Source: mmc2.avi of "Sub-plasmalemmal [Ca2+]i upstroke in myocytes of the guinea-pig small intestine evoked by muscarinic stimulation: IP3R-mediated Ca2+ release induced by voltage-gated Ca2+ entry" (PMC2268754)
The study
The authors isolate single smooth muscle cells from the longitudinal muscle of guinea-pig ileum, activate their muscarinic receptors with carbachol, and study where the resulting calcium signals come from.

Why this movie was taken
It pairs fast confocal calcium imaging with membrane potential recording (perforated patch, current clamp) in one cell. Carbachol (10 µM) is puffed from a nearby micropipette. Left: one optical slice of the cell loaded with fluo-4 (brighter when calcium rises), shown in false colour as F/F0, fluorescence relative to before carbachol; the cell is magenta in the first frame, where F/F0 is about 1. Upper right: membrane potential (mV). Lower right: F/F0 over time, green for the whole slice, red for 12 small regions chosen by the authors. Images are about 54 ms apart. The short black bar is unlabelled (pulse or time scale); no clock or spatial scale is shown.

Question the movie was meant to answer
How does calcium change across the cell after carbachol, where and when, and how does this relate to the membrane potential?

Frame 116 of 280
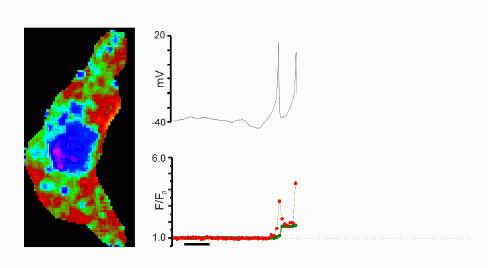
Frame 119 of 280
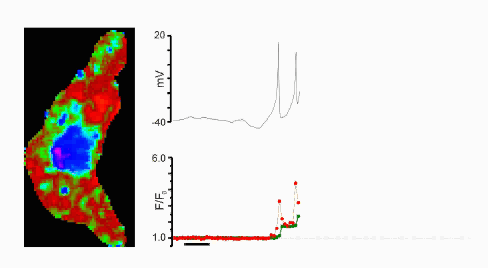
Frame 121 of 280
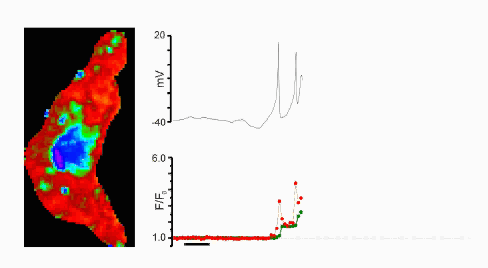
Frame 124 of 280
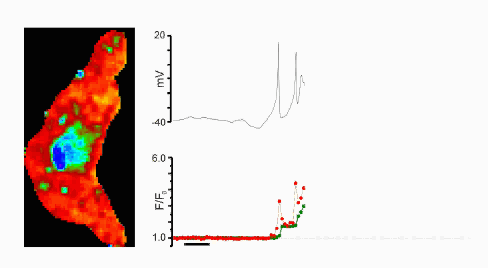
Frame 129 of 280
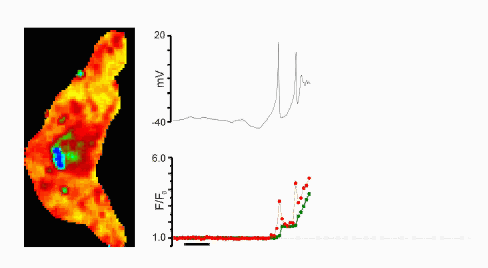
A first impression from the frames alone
After the second spike calcium switches from a step to a nearly constant-rate ramp, and the third spike adds no visible step. Frames: after spike 1 the whole-slice trace steps to about 1.7 and stays flat until spike 2. After spike 2 it climbs almost straight from about 2 to about 6 with no kink at the blunted third peak or on the plateau, while voltage sags slightly. Inference: the second spike may push IP3-primed stores past a threshold into self-sustained release, or the plateau may open a steady entry path. A steady rate despite rising calcium suggests a supply limited by something other than spikes. Dye nonlinearity could straighten the curve.

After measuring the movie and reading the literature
Calcium steps, nearly pauses, then climbs steadily
In one gut muscle cell, two electrical spikes each raise calcium by a step, then calcium slows for one image and climbs steadily to its peak, with the faster climb coinciding with a weak third depolarisation after which the membrane stays depolarised; what drives the climb is untested here.

A gut muscle cell exposed to carbachol fires spikes, and each spike lets in calcium that helps IP3 receptors empty nearby stores. The first reader saw calcium change, after spike two, from a step to a nearly straight ramp, with spike three leaving no visible step. What causes the ramp cannot be tested with these movies: no run clamps the membrane back to rest or blocks channels during it.

The step and the ramp are real in this one cell. The plotted whole-slice trace is flat near 1.7 between the first two spikes and then climbs almost straight to about 6.6. The decoded images rise at 9.5 F/F0 per second over images 121-134.

The timing needs correcting. The plotted whole-slice trace runs about one image behind the displayed images, in 2 of 2 movies. In the images, spike two adds +0.97, the next image only +0.22 (+0.06 at the cell edge), and image 121 onward about +0.5 each. This dip survived 60 of 60 palette changes. Image 121 coincides with the blunted third peak, about -8 mV, after which voltage stays above about -18 mV. The third depolarisation thus makes no step but coincides with a doubling of the rate.

Two measurements limit any simple story. The image after each of the 4 other spikes shows no gain (-0.11 to +0.01), so the +0.22 here means a slow climb had already begun before the third depolarisation was complete. And calcium later falls from 7.3 to 3.1 while voltage holds near -10 mV, so depolarisation alone does not sustain it.

All 3 spikes of the companion movie repolarise and give no ramp, but its carbachol pulse was shorter. In Fig. 2, 2 of 5 unpatched cells show step, step, climb; 3 do not. The likeliest account is store release through IP3 receptors supported by calcium entry while the membrane stays depolarised (about 50%). A threshold crossed at spike two (25%) and a stronger IP3 signal (20%) remain open. The paper's blockers argue against entry alone. The straight line does not show a limited supply, because the dye can straighten an accelerating rise.

Fig. 1C already plots the recording, and the authors give the general mechanism. The near-pause, the rate change and the trace offset are not described in the text read. This is a small refinement in one cell; returning the voltage to rest after spike two would decide it.

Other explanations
(a) Spike 2 pushes primed stores past a threshold (first reader), about 25%, raised after a check. For: inner-cell climb of +0.28 in the very next image, above all 4 other spikes. Against: spike 2 of mmc1 reaches a similar decoded level (3.4) and stops; the rate about doubles only at the third depolarisation.
(b) More carbachol/IP3 from the 600-ms pulse, with the depolarised plateau a companion, about 20%. For: the only ramp is in the long-pulse recording. Against: nicardipine sensitivity shows that IP3 release without voltage-gated entry is slow and small. Not separable from the plateau in this cell.
(c) Entry alone through voltage-gated or muscarinic cation channels, under 5%. Against: after store depletion or IP3-receptor block only a slow, small rise remains; with stores emptied and voltage-gated channels blocked there is none. Caveat: xestospongin also cut calcium current by 74%.
(d) Dye and display: shape the straightness and rounded top; they do not create the rise, which appears in shell, mid-cell and nucleus.
(e) Slow nuclear filling contributes to the straight whole-slice trace, but shell and mid-cell ramp too.

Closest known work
Nearest, opened: PMC2268754 (source). Same recording and general mechanism. Left as new: only the near-pause after spike 2, the speeding-up at the third depolarisation, and the trace offset, in one cell.
PMC10232893 (opened, keyword passages only): review of muscarinic TRPC4 current, depolarisation, spikes and L-type entry in ileal myocytes; same electrical scheme, no step-to-ramp kinetics in the passages seen.
PMC3168483 (opened): review of depolarisation-driven contraction of gut segments in calcium-free solution; related release idea, different preparation, not seen in single cells.
PMC8703819 and PMC3499395 (not opened, search openings only): TRPC4 current in mouse ileal myocytes; sustained window calcium influx in mouse aorta.
Seven searches found no other open paper on this switch; the search covers only open titles and abstracts.

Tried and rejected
My own first reading, that the ramp starts at the third depolarisation, was narrowed: compared with the image after 4 other spikes, calcium was already climbing at 119. Scan order: the spike-1 response appears first on the right (image 99) then the left (101), compatible with scan order, but at 119 all five x-bands of the shell slow (+0.21, +0.10, -0.04, -0.02, +0.05) and all speed up at 121. Palette error: dip kept in 60 of 60. Repeated frames: only changed images used. A first decoding that included white background was discarded. The black bar (25 pixels, about 500 ms) matches the 500-ms scale bar of Fig. 1C rather than the pulse. Green centroids overlapped by red (images 136-141) were not used for fine slopes.

